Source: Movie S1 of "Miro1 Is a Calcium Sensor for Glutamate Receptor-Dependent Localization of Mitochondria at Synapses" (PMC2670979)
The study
The authors use cultured rat hippocampal neurons to study Miro1, a GTPase with calcium-binding EF hand domains, and test what part it plays in the transport of mitochondria in dendrites.

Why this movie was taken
It is part of the basic description of Miro1 in mammalian neurons, where its location was not known. Living neurons were transfected with two constructs: Miro1-GFP (green) shows where the Miro1 protein is, and mtdsred2 (red), a red fluorescent protein targeted to mitochondria, marks the mitochondria. Pixels with both signals look yellow. No glutamate or other drug treatment is mentioned for this movie. It is a single panel of live-cell confocal time-lapse, with one image about every 5 s; the printed clock (read as min:s) runs from 00:00 to 05:13. There is no scale bar, and the caption does not say whether the processes shown are dendrites or axons.

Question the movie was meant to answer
Where is Miro1-GFP in neuronal processes relative to the mitochondrial marker, and how do the labelled structures behave over time?

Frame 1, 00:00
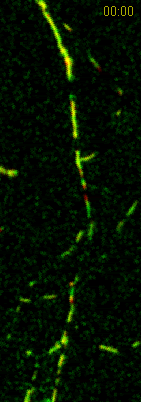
Mitochondria are strung along the thin processes of a living hippocampal neuron, supplying ATP and buffering calcium far from the cell body. They normally travel on microtubules, pulled by kinesin or dynein, with long pauses between runs. From other work, Miro1 is anchored by its tail in the outer mitochondrial membrane, with its GTPase and EF-hand domains facing the cytosol, and adaptor proteins link it to the motors. The movie asks whether Miro1-GFP sits on mitochondria in these processes and stays with them as they move or rest.

At the start, Miro1-GFP is concentrated on mitochondria: it overlaps mtdsred2 along most of the rod-shaped organelles, while the gaps between them hold little GFP above background, so little of the protein appears to be free in the cytosol. The mitochondria lie end to end along the main process, in a long, nearly continuous stretch at one end and shorter rods farther along, with one forked where a side branch probably leaves.

The match is uneven. Some tips show mainly Miro1-GFP and a few short segments mainly mtdsred2, perhaps because one marks the outer membrane and the other the matrix, or because expression varies; movement between channel exposures could also offset them. One frame cannot show which mitochondria are moving.

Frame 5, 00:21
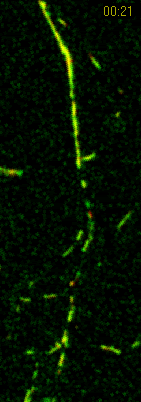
At least one mitochondrion is now running along the main process while most neighbours rest, and Miro1-GFP travels with it. The runner starts beyond the bend and moves towards the long, nearly continuous stretch, advancing in every image at a similar pace; at 00:21 it has passed the resting rods at the bend. A second organelle, just beyond the fork, shifts the opposite way and seems to stop beside them. Steady movement in both directions suggests motor transport on microtubules rather than diffusion, but does not identify the motor.

Miro1-GFP lies ahead of mtdsred2 on both, whichever way they go, while most resting mitochondria overlap. This favours the exposure offset raised earlier, with mtdsred2 captured first. Some resting organelles differ too: the faint rods at the bend hold mainly Miro1-GFP and a dot farther along is rich in mtdsred2, so marker content probably also varies between mitochondria.

Several neighbours come together. Off to the side of the bend, two pieces that lay apart at 00:00 form one rod by 00:16, and in the side branch a small organelle runs into the rod beside the upper stretch. The gaps along the upper stretch have also closed, as mitochondria there slide or extend into end-to-end contact; fusion is possible, but not shown.

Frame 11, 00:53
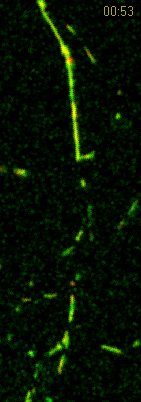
Motor-driven runs begin, pause and end while most mitochondria rest, and Miro1-GFP stays with them throughout. The runner passes a resting dot and reaches the branched end of the long stretch by about 00:32, then can no longer be distinguished there; whether it docks, fuses or continues alongside is unresolved. The second organelle had only paused at the bend: it sets off again by 00:27, passes the mtdsred2-rich dot by 00:43 and merges in the image with the rods farther along, where the signal has shifted on to the next rod by 00:53.

Two organelles also separate. The rod off to the side of the bend parts by 00:37 as its far piece pulls away and the near piece stays. These were two pieces before they joined, so neighbours losing contact is the simpler reading there, though brief fusion followed by fission is possible. The mitochondrion on the opposite side opens a gap by 00:53, through fission under motor pull or overlapping neighbours sliding apart. Miro1-GFP marks the separated side-rod pieces, with mtdsred2 briefly left between them. As with the second organelle, mtdsred2 trails the movement, supporting the exposure offset.

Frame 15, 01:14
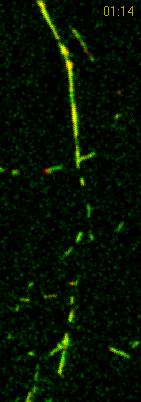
A motor-driven run begins on the mitochondrion opposite the side rod, and part of the organelle stays behind. It creeps and lengthens until about 01:04, then its leading part pulls free by 01:09 and speeds towards the main process. The remnant keeps both markers, so this could be fission under motor pull, although two touching mitochondria parting would look the same. Miro1-GFP overlaps mtdsred2 while the organelle is slow and leads it more as it accelerates. That scaling with speed further supports the exposure offset, though Miro1 enrichment at the leading end is not excluded.

Traffic also passes through the forked cluster. A Miro1-GFP tip emerges from the last rod before it at 00:58, a moving signal bridges the gap by 01:04 and is inside the cluster by 01:09, and at 01:14 the cluster meets the rod beyond it, with mtdsred2 again trailing Miro1-GFP. This is probably one mitochondrion running through, and its path continues that of the organelle last followed into these rods.

The far piece of the side rod leaves the field by 01:04, while its partner stays. Two rods beside the long stretch close their gap by 01:09, by contact or fusion. A large resting rod on a process beside the cluster starts to creep outward.

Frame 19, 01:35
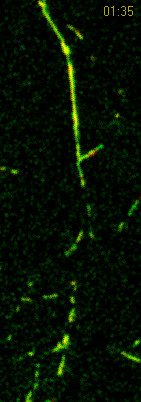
Mitochondria are passing through the branch points on motor-driven runs, and Miro1-GFP stays with every moving piece. The runner from the opposite side separates: its leading part nears the branched end of the long stretch by 01:19 and has joined it by 01:25, while a trailing piece pauses, then follows by 01:30. By 01:35 that approach is clear and the side-branch rod is longer, with Miro1-GFP at its outer tip ahead of mtdsred2. Probably one piece crossed into the branch, though it may instead have pushed or pulled the rod outward.

At the forked cluster, the contact reopens by 01:19 and the moving signal emerges beyond the rod, reaching the field edge by 01:30. This favours a mitochondrion running through over lasting fusion there. The large rod beside the cluster slides steadily outward as a whole, mtdsred2 trailing slightly at this slower pace.

The lower tip of the long stretch slides onto the neighbouring dot, and the gap behind it closes by 01:35. The rod beside the upper stretch separates again, leaving a resting dot.

A mitochondrion also enters where the side rod's far piece left, perhaps that piece returning. Miro1-GFP leads on this inward run too, as the exposure offset predicts.

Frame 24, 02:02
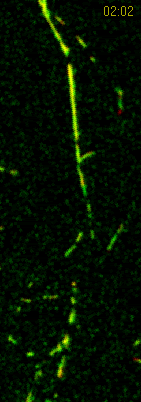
A motor-driven mitochondrion carries Miro1-GFP out of the branch point and along the side branch. Its outer part begins separating from the branch rod by 01:40, rounds the curve by 01:46 with mtdsred2 trailing, then slows as it meets the first resting dot, reaching the second by 02:02. The first dot, which had kept its place since the start, is no longer there afterwards, so the passing mitochondrion has probably taken it along, by fusion or by dragging it; the second dot remains. The branch rod stays behind, shortened, which favours the earlier idea that a mitochondrion crossed into the branch over displacement of the whole rod.

The returning organelle joins the side rod's near piece by 01:40, and the combined rod creeps inward; contact or fusion could explain this. The large rod beside the forked cluster has moved almost out of the field by 02:02.

Other contacts loosen. The rod beside the upper stretch splits into two pieces that move apart, and a gap opens at the upper kink of the long stretch by 02:02. The gap below the branch point reopens by about 01:46 and closes by 01:56, then the lower tip advances, Miro1-GFP leading. These short-lived joins argue against stable fusion there. Most other mitochondria rest with both markers overlapping.

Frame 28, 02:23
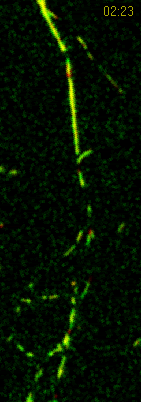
Motors split moving mitochondria from resting ones at several sites, and Miro1-GFP stays on both parts. The side rod parts by 02:07: a remnant with both markers stays, while the other piece runs steadily inward, nearing the main process by 02:23 with Miro1-GFP ahead. Its earlier join was therefore contact, or fusion soon undone by fission.

Another piece leaves the lower tip of the long stretch by 02:07, reaches the bend by 02:12 and slows there, while a gap opens just below the branch point.

The mitochondrion in the side branch rounds the next turn by 02:12 and slows, its markers overlapping again. By 02:23 it is longer and thinner, reaching towards the dot beside the upper stretch, probably under motor pull on one end. The small piece that had parted from the rod there has meanwhile crept the other way and meets the long stretch by 02:23.

The upper gap in the long stretch is bridged only by mtdsred2 at 02:12, reopens, and narrows by 02:23 as a short segment shifts across with Miro1-GFP ahead. The brief mtdsred2 signal fits an organelle that had left the gap by the later Miro1-GFP exposure, so the continuous signal can hide traffic.

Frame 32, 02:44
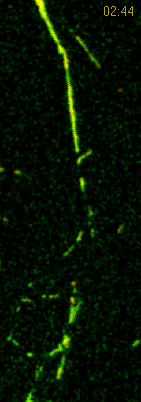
Motor-driven mitochondria converge on shared stretches of the process, with Miro1-GFP on each of them. The organelle that slowed at the bend sets off again by 02:28 and runs steadily, uncovering the faint dot that was already resting there, and passes the next resting dot by 02:39. The freed side-rod piece enters beside it, and by 02:44 both have met the mitochondrion before the forked cluster, where they can no longer be separated. Miro1-GFP leads mtdsred2 on both runs.

In the side branch, the thin organelle leaves the second resting dot by 02:28, shortens, then speeds up after 02:34 and joins the pieces beside the upper stretch into one rod by 02:44. This fits the earlier idea of pull on one end. The dot has kept its place throughout, so it is a resting neighbour that the organelle passed over, not a fragment shed from it.

A segment of the long stretch slides across the upper gap by 02:34, and the small piece beside it is no longer distinct from the stretch. Behind the segment, a thin Miro1-GFP-rich bridge closes the new gap. It lies still yet stays poor in mtdsred2, which exposure offset explains poorly; a narrow tubule with little matrix is a likelier guess. Contact or fusion would explain all these joins.

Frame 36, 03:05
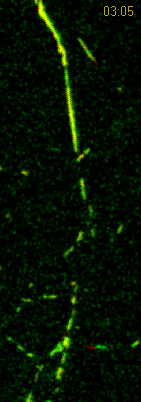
Motors now pull the converged mitochondria apart and route them through the forked cluster, with Miro1-GFP on each moving piece. One piece bridges to the cluster by 02:49 and merges into it by 02:55; by 03:00 a mitochondrion leaves on the opposite side and runs on through 03:05, along the course that the large rod took earlier, probably a crossing branch or neurite. It may be the same organelle or one released from the cluster. At 03:05 a second piece is probably entering: mtdsred2 lies between the rod and the cluster, the base of one arm fills with Miro1-GFP, and the rod left behind is shorter and thinner. The earlier convergence therefore did not hold everything together.

A small mitochondrion also leaves the upper end of the rod beside the long stretch and reaches that stretch by 03:00. The rod then shortens from its other end.

Beyond the cluster, a mitochondrion moving outward at 02:44 reverses by 02:55 and extends towards a resting dot. Its Miro1-GFP-rich end switches with it, arguing for the exposure offset over a fixed Miro1-rich end. Reversal probably reflects a change in motor balance.

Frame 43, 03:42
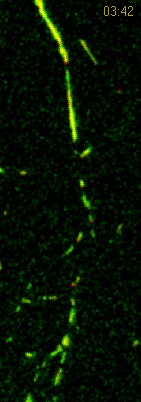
Motors keep clearing traffic from the forked cluster in several directions, and Miro1-GFP goes with each departing mitochondrion. The organelle on the crossing path runs outward, pauses briefly at 03:16, when its two markers coincide, and is leaving the field by 03:21; loss of the offset on stopping is what sequential exposures predict. Another runs from the cluster along one arm at 03:10 and reaches the mitochondrion at the field edge by 03:16, probably the second piece passing through, while the rod behind it withdraws and thickens. A small faint organelle sets off the other way by 03:16, passing the mtdsred2-rich dot, pausing near 03:37 and entering the bend by 03:42.

Below the branch point, a rod parts by 03:32, leaving a small remnant while its other piece creeps towards the bend; fission or separating neighbours both fit. The tip of the long stretch retracts by 03:10, and a gap opens and widens at its upper end, beside the thin Miro1-GFP-rich segment, which stays poor in mtdsred2. The side-branch rod briefly extends into the main process, then withdraws. The rod beside the upper stretch shortens, then lengthens again, so mitochondrial length changes reversibly, probably under shifting motor pull.

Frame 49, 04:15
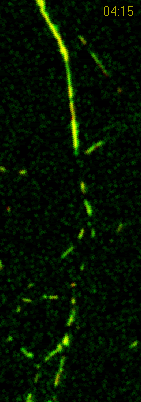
Motors now stretch and split some mitochondria while small ones run in file, and Miro1-GFP accompanies each. The small organelle already in the bend reaches the rod below the branch point by 03:48, a second follows the same route steadily and arrives by 04:04, and a third starts by 04:04 and stops short. Miro1-GFP leads mtdsred2 during the runs.

The rod beside the long stretch lengthens from 03:59, then by 04:09 its outer part pulls free and leaves a remnant with both markers, as expected for fission or parting neighbours. At 04:15 the freed piece has stopped advancing and mtdsred2 lies at its outer end, so it has probably begun to reverse; a fixed Miro1-rich end would not switch like this.

The long stretch closes its upper gap by about 04:04, an mtdsred2-rich patch appears farther along, and its tip then advances to the branch point, probably as traffic enters from above. The side-branch rod lengthens outward. On one arm of the cluster, a small mitochondrion that has been creeping inward for more than two minutes reaches the cluster and joins it by 04:04, showing that transport here can also be very slow. Many others rest, with both markers overlapping.

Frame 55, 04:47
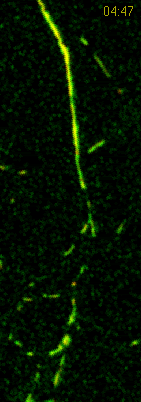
Motors are lengthening, joining and parting mitochondria on both sides of the branch point, and Miro1-GFP stays on every piece. The tip of the long stretch pulls back slightly at 04:25, with mtdsred2 outermost, then advances from 04:36 with Miro1-GFP leading, and its thin extension meets the resting dot by 04:41. Its leading marker switches with direction, as the exposure offset predicts.

Nearer the bend, a thick rod slides onto the short one beyond by 04:31 and becomes longer and thinner, while a small piece probably runs from it back to the dot. A neighbouring rod then moves up to meet it, forming a Y by 04:47; contact or fusion would fit.

The freed piece beside the long stretch did reverse: it rejoins its remnant by 04:25 and parts again by 04:36, so that join was brief.

Off the cluster, a mitochondrion separates by 04:20, leaving a dot carrying both markers, and the arm shortens and thickens. Many others rest.

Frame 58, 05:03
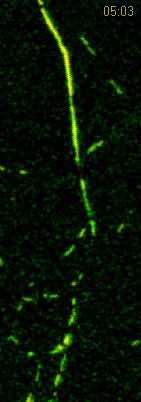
Motors, probably of opposing polarity, are pulling mitochondria apart, and Miro1-GFP stays on each separated part. The lower end of the long stretch slides towards the bend at 04:52, while its rear thins and parts by 05:03, with mtdsred2 left on both sides of the new gap. Miro1-GFP leads at its advancing tip, which nearly meets the next rod. Fission under tension or separation of abutting mitochondria would fit.

The freed piece beside the upper stretch divides by 04:52: one part runs back to the remnant, joining it by 04:57, while the other runs outward to the resting dot. Miro1-GFP leads on both, so the marker offset follows travel direction even for halves of what looked like one organelle.

The Y near the bend comes apart by 04:52 as the side rod withdraws, so contact, rather than lasting fusion, explains that join. Most other mitochondria rest with overlapping markers.

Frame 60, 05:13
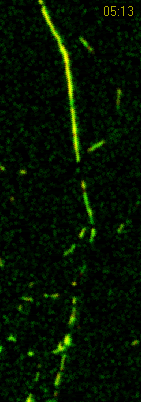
Motors continue to pull mitochondria along the process, and the split in the long stretch persists. The mtdsred2 left in the gap is gone by 05:08. The freed lower part then lengthens towards the bend, its tip advancing by 05:13 while its rear stays near the gap. The rod ahead also slides towards the bend, Miro1-GFP leading, so the two stay apart.

In the side branch, the outward-running piece rounds the turn by 05:08 and by 05:13 continues along the branch towards the branch point. mtdsred2 trails, and the resting dot probably lies at its rear end. Between the forked cluster and the bend, a faint organelle moves towards the bend with the same offset.

Over these five minutes, Miro1-GFP stays with resting, moving, reversing and separating mitochondria. This supports a lasting residence on the organelle rather than recruitment only during runs, though exchange of individual Miro1 molecules would not be seen, and colocalisation alone cannot show that Miro1 drives transport.

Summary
Mitochondria supply ATP and buffer calcium far from the neuron's cell body, and motors, probably kinesin and dynein on microtubules, reposition some of them while many stay put. Here most rods keep both markers and barely move, while a minority run, pause and reverse. One runs along the main process to the long stretch (00:21–00:32). Another moves the opposite way, apparently through the rods and the forked cluster, and reaches the field edge (00:27–01:30). Another pulls free opposite the side rod (01:09), reaches the branch point (01:25), and a mitochondrion then runs out along the side branch, apparently taking a resting dot with it (01:40–02:02). Others converge before the forked cluster (02:44) and leave it by different routes (03:00–03:21), and small ones follow one another towards the branch point (03:16–04:04). One mitochondrion reverses by 02:55 and another by 04:25. Organelles also stretch, join and part repeatedly. Miro1-GFP accompanies mitochondria throughout, whether they rest, run, reverse or separate.

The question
Miro1-GFP is on mitochondria, with little extra signal between them. Resting organelles overlap at 00:00, 04:15 and 05:13, though the balance of markers differs between them: rods at the bend stay rich in Miro1-GFP and a dot farther along stays rich in mtdsred2 for all five minutes. Moving organelles carry Miro1-GFP too (00:21, 01:14, 02:02), and separated pieces keep both markers. Miro1-GFP leads mtdsred2 during runs in either direction and the lead vanishes when a runner pauses (03:16). It fits exposures taken roughly 2–3 s apart, mtdsred2 first. The movie therefore answers clearly where tagged Miro1 is and that it stays with mitochondria over five minutes. It answers behaviour only partly: it does not identify the motors, test whether Miro1 is needed, or show calcium's effect. Overexpressed Miro1-GFP might also alter mobility. A process labelled with mtdsred2 alone in the same study (Movie S2, before glutamate) also has a mitochondrion that runs, pauses and reverses among resting ones, so such behaviour does not require the extra Miro1, but single processes cannot compare its amount.

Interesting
1. Many end-to-end joins last only seconds, such as the side rod (01:40–02:07) and the Y near the bend (04:47–04:52). They could be brief fusions or mere contacts. The joins and partings are clear, but their nature is not. Photoactivating a matrix GFP in one partner would show whether contents mix.

2. Parts of what looked like one mitochondrion ran in opposite directions at 04:52, which suggests opposing motors acting at its two ends, or two abutting neighbours. In vitro, single TRAK adaptor complexes avoid a tug-of-war between kinesin and dynein (PMC10011603), so opposite pulls would probably need separate complexes. I am moderately sure of the opposed movement and unsure of the cause. Imaging outer membrane and matrix at higher resolution, with EB3 to map microtubule polarity and kinesin or dynein inhibited in turn, would help.

3. A thin bridge in the long stretch stayed rich in Miro1-GFP and poor in mtdsred2 from about 02:44 to 04:04, nearly still for over a minute. Exposure offset or passing traffic would not last so long, so a narrow tubule with little matrix is the better guess; a mitochondrion with less mtdsred2, or the dimmer signal of a thin structure, is also possible. My confidence is moderate that the difference is real and low on its cause. Simultaneous two-channel imaging with a second outer-membrane marker would separate these.

